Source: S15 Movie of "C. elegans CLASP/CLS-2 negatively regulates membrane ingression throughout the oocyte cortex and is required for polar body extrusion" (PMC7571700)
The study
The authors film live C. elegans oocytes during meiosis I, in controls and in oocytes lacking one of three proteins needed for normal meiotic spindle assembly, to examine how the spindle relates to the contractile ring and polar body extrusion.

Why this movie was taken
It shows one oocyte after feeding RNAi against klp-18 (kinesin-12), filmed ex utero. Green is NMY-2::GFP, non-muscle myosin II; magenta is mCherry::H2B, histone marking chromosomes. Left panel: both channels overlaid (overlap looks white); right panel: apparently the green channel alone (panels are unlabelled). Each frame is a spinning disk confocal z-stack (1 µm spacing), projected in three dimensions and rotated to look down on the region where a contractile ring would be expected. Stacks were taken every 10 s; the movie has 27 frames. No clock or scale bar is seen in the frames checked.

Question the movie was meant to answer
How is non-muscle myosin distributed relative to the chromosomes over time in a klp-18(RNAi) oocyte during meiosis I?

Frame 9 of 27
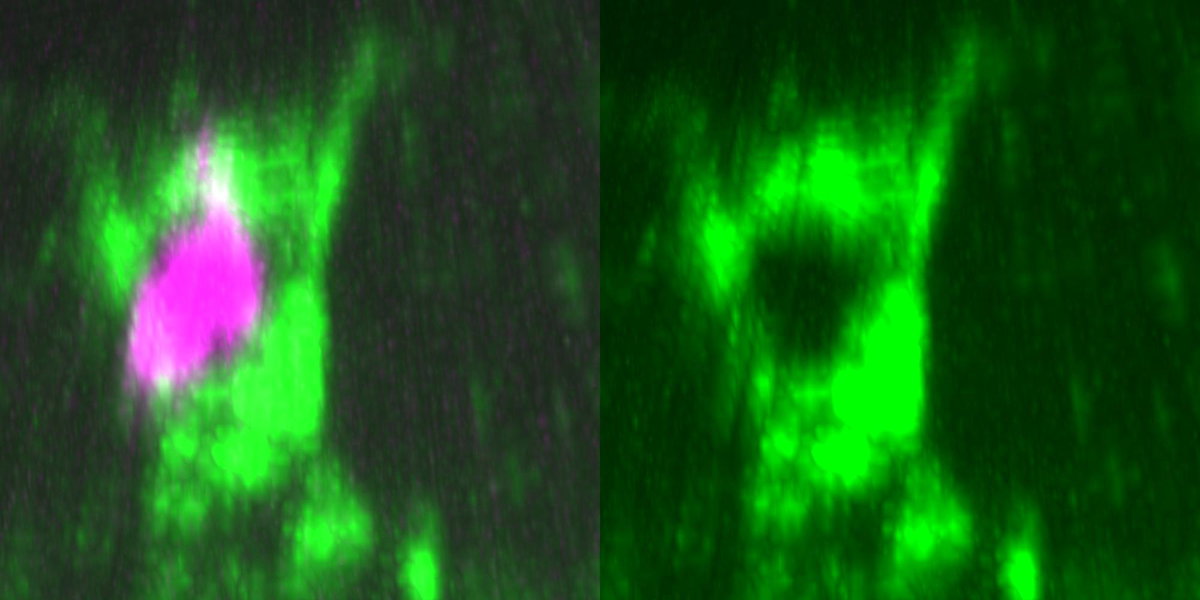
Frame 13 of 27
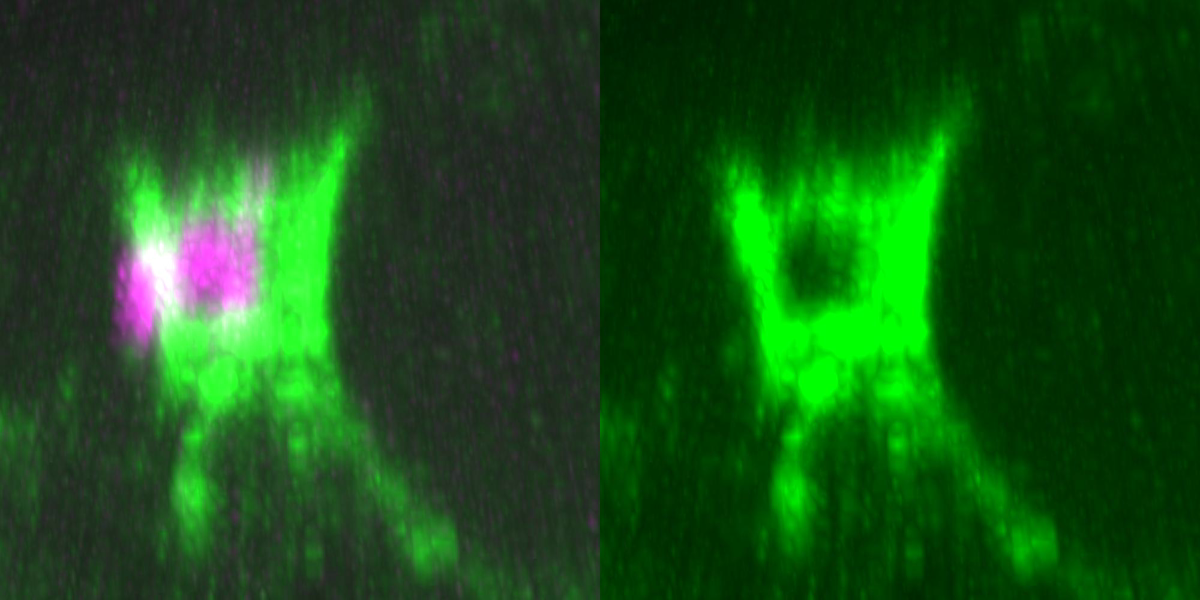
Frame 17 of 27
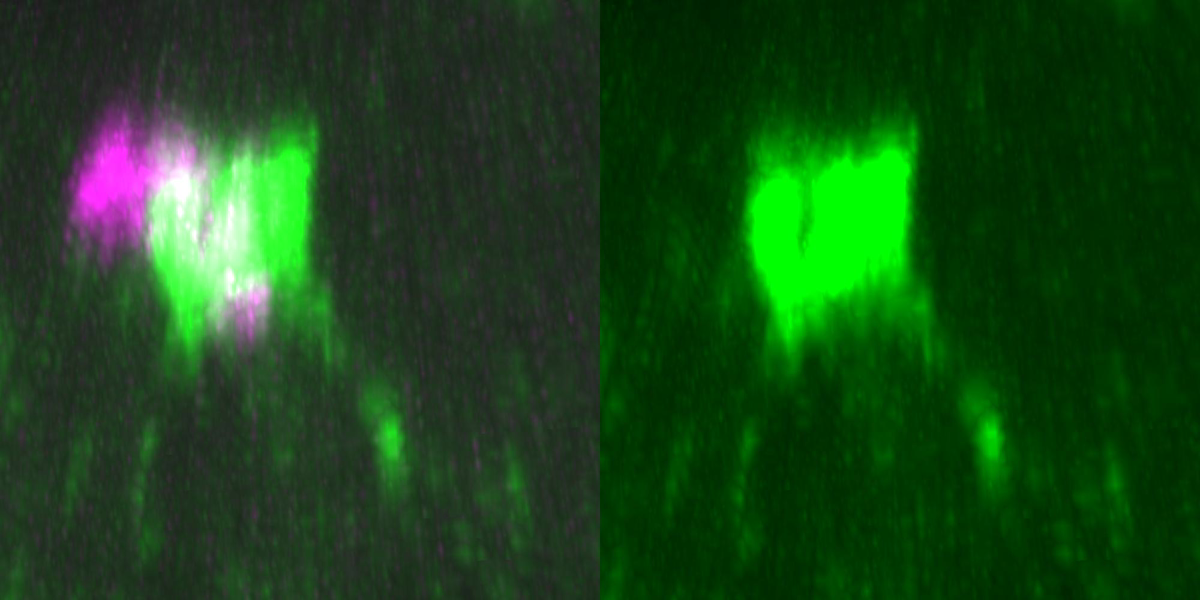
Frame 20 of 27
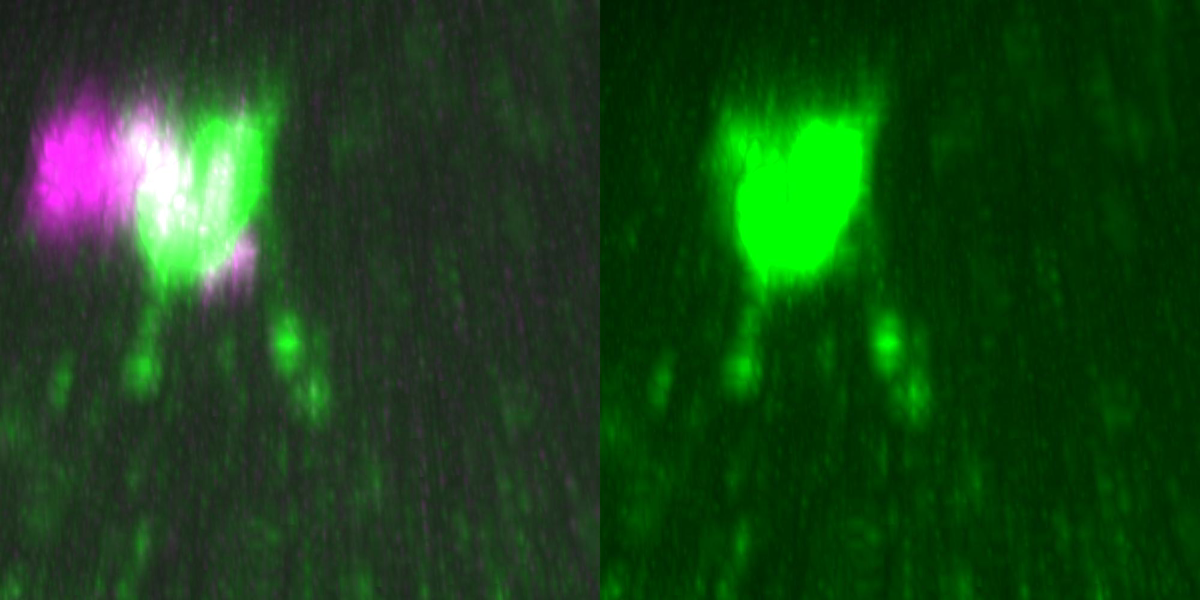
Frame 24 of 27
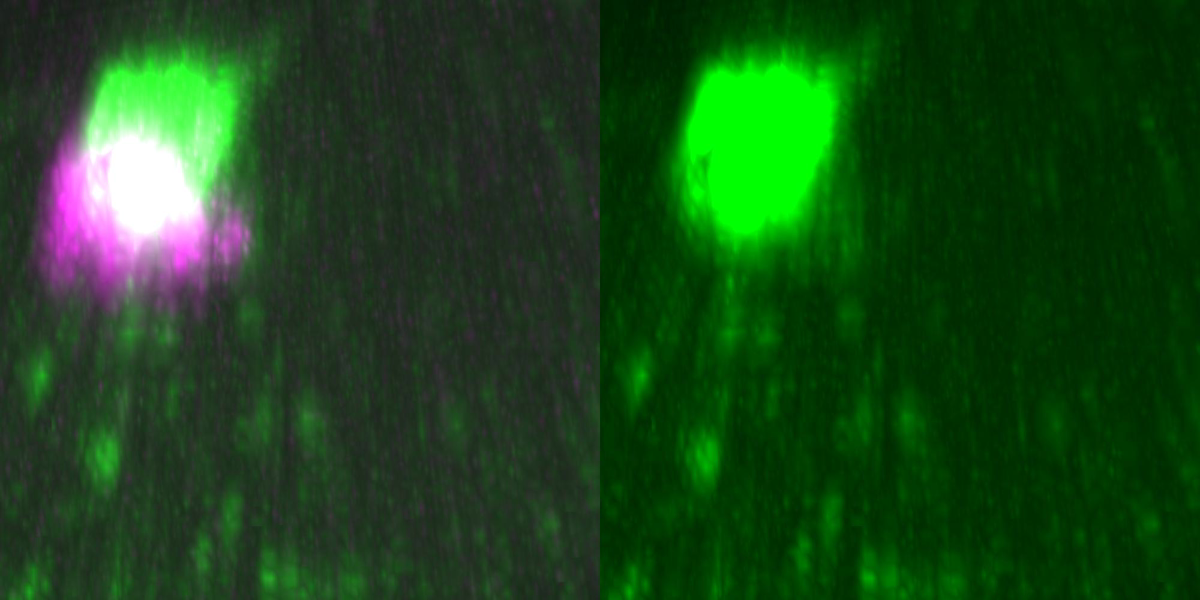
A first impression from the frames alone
Chromatin jumps outward on one flank and emerges at another edge just as the slit shuts. Histone inside the opening becomes smaller, dim and speckled through frames 13-16. Between frames 16 and 17 the bulk outside one flank suddenly extends away from the ring, while a small patch appears beyond the ring's near end. Neighbouring myosin shifts much less. The two changes coincide with loss of the opening. Inference: ring closure may squeeze one connected chromatin mass in two directions, making an unequal partition mechanically and without a bipolar spindle. Chromatin may instead lie beneath the ring and rotate into view.

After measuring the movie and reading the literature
Chromosome clump may divide as ring closes
In a worm egg whose chromosome-separating machinery was disabled, chromosomes gradually come to lie beside and beyond a closing muscle-like ring; the apparent sudden jump is mostly the whole region moving, but side-view movies of two other such eggs show one chromosome clump becoming two while the membrane pinches in, with the cause untested.

The two decisive tests cannot be run here: histone on each side of the ring in 3D, and the same oocytes without constriction. One repeat test, the other end-on klp-18 movie, came out negative (S16, 0 of 1).

When the kinesin KLP-18 is missing, worm oocytes build a one-poled spindle that cannot pull chromosomes apart, yet a myosin ring still forms and closes. The first reader saw chromatin jump out of one flank of that ring, and a patch appear at another edge, as the opening shut, and proposed that the ring squeezes one mass in two.

The end state is real; the suddenness mostly is not. The opening shrinks from 7931 px at frame 10 to nothing at frame 16, and histone then lies beyond the left flank and at the lower right. But between frames 16 and 17 ring and chromatin moved together, by (-25,-47) and (-29,-44) px. The share of histone outside the flank rises smoothly from 0.02 to 0.41 over frames 11-19. The lower patch is already there at frame 16, hidden by bright myosin. A modest extra widening, 135 to 168 px, remains. Summed signal falls and recovers strongly, so it cannot be budgeted, and by frames 24-27 the mass has swung below the ring in the view. This movie alone cannot tell partition from rotation.

Side views help. In 2 of 2 klp-18 membrane movies opened, a single mass becomes an outer and an inner one during furrowing. In S7 the valley between lobes falls from 0.77 at frame 12 to zero by frame 19; S8 follows more slowly and irregularly. By eye about 4 of 8 oocytes in S5 Fig look divided; two extruding and both failing ones do not. In S7 elongation starts at or before furrow ingression, which leaves residual segregation open, and no pole marker was used. In mei-1 S17 the ring fails and chromosomes stay together, but its spindle differs. Control S11 shows the expected two masses.

Seen: division coinciding with furrowing in two oocytes. Untested: constriction as cause, and that S15 is the same event.

The paper reports failed segregation and successful extrusion for klp-18, and says a furrow appears to push chromosomes apart only for cls-2. Fig 4C prints this movie but skips frames 16-26. What is left as new is small: their own klp-18 images suggest a similar division. Papers read in part did not report it. Counting chromosomes in klp-18 polar bodies would settle whether extrusion is partial.

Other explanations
1. Field motion plus changing tilt brings chromatin lying beneath the ring into view. For: ring and chromatin move together about 50 px at f16-17; mass swings below the ring at f24-27; S16 has no jump. Against: width still grows 135 to 189 px. Explains most of the apparent jump; as sole explanation about 30%.
2. Residual bipolar segregation from incomplete knock-down. For: S7 lobes are fairly even (outer share about 0.3-0.5) and look like an anaphase; elongation starts as or before the furrow does; no pole marker used. Against: authors chose conditions with no segregation seen in meiosis I or II. About 12%.
3. Monopolar-anaphase movement or chromosome individualisation, with the ring closing between chromosomes. For: klp-18 chromosomes move on the monopole. About 6%; could act together with the main explanation.
4. Bleed-through or spliced frames. Against: red channel does not copy the ring, and ring motion is continuous. About 2%.

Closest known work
Nearest, opened: PMC7571700 (the source). Same: a furrow pushing an unsegregated mass apart, stated for some cls-2 oocytes. Left as new: only that two klp-18 movies with successful-looking extrusion show a similar division in the authors' own images, unstated in the passages read.
PMC8963883 (opened by passages): klp-18(RNAi) chromosomes return to the monopole at anaphase; mini-anaphases only after dynein removal; no ring-driven partition in passages read.
PMC5614648 (opened by passages): in klp-18 'chromosomes do not segregate into distinct groups'; this goes against residual segregation, and on its face against two groups. KLP-15/16 with SPD-1 loss can eject all maternal DNA.
PMC10569601 (opened by passages): follow-up on actomyosin ingression; no klp-18 or chromosome pushing in passages returned.
Connolly et al. 2014: not opened; cited in the reviewer response for apparent extrusion of all chromosomes in a klp-18 allele.

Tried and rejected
A check crashed and was rerun as a check. Mass conservation failed as a test: summed signal about halves then doubles, with saturation and projection. The fill-based 'inside ring' fraction was not used before f10, when the ring was open. S8 after f24 is unreliable; outer share assumes the outer side is at left. Searches 24-26, 29-31 and 35 returned no paper reporting ring-driven chromatin partition in klp-18; this is a limited search of titles and abstracts.

